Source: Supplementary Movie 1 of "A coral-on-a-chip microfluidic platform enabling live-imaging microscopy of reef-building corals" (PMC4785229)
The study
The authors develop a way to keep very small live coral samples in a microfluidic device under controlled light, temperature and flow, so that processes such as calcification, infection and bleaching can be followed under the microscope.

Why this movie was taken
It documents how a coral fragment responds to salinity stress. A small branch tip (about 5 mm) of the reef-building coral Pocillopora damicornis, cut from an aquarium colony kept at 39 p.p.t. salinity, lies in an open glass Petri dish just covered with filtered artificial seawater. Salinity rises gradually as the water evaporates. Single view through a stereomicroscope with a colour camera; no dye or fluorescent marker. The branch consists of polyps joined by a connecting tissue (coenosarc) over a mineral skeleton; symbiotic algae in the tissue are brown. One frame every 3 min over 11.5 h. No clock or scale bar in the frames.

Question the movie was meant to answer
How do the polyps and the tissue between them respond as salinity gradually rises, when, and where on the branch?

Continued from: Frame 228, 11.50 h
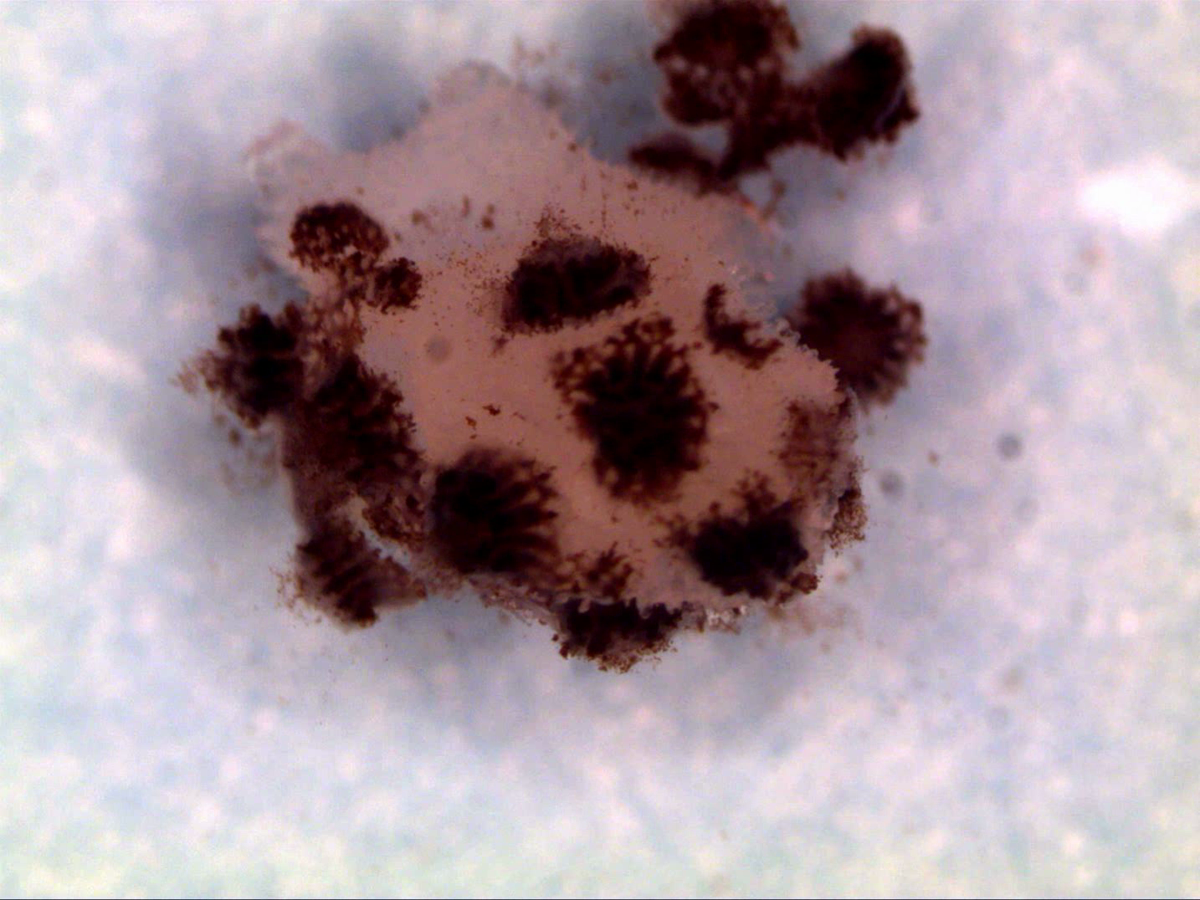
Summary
A coral colony is a continuous sheet: coenosarc joins the polyps over the skeleton, links their gastrovascular cavities and is anchored by desmocytes. In this movie those connections fail while the polyps keep their body plan. Through 4.41 h the coenosarc between cups holds and the retracted polyps make small, reversible movements; the only growing change is a speckled patch on one polyp's cup wall, from about 2.4 h. From about 5.1 h the side polyp bulges outward, and by 5.88 h mesh opens beside the obliquely viewed polyp. From about 6.3 to 8.3 h the coenosarc clears between cups, leaving pale surface, probably bare skeleton, while polyps round up one after another. Polyps break through on the flank and lower edge from 7.0 to 7.4 h. Tissue then lifts: the flank polyp from its rim at about 8.5 to 8.8 h, a hanging flap by 9.88 h, a ribbed disc at 10.18 h, and at 10.69 h two polyps come off joined by coenosarc. At 11.50 h several polyps still sit in place, all densely pigmented. This fits polyp bail-out, probably driven by contraction and weakened adhesion; apoptosis and proteolysis are known from other *Pocillopora* work (PMC8258201) and are not shown here.

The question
The movie answers this partly. It shows order and place well: connecting tissue opens first near the central cups and clears from the ridges (5.88 to 7.35 h), the flank and lower edge break open from 7.0 to 7.4 h, and the upper lobes clear mostly by 9.37 h. Polyps contract and round up, and some lift at the flank and margins (8.5 to 10.69 h), while the face-on polyp stays seated at 11.50 h. The frames at 4.41, 7.35, 9.37, 10.18 and 11.50 h show this best. In another hypersaline experiment, *Pocillopora* polyps had retracted at 43 and detached by 47 parts per thousand (PMC10433994), but without salinity readings or a constant-salinity control this movie gives no threshold and cannot exclude cutting, still water or falling oxygen as contributors. The hidden underside, possible tethers and unknown viability leave complete release and survival unproven.

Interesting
1. Coenosarc pieces with no visible polyp compact and curl, including the upper-lobe arc (10.13 h) and the island beside the face-on polyp (11.50 h). Coenosarc may therefore generate its own contraction; fairly likely, though elastic recoil or osmotic shrinkage could contribute, and the raft's tightening ended within minutes. Myosin inhibition and actin staining would test this.

2. Two polyps leave as a joined raft, while elsewhere coenosarc breaks between polyps. Other pocilloporids also release both single polyps and patches (PMC8258201). The balance between desmocyte anchorage and tissue cohesion may decide which. The physical link is clear; the role of desmocytes is a guess. Electron microscopy of desmocytes at timed stages and peel-force measurements would test it.

3. Neighbouring polyps respond hours apart, with the face-on polyp among the slowest, and slow loosening often ends in a step lasting minutes. Local anchorage, polyp age or wound distance may set timing; confidence is low from one branch. Replicate branches, with uncut controls, mapped polyp positions and controlled salinity ramps, would separate these.

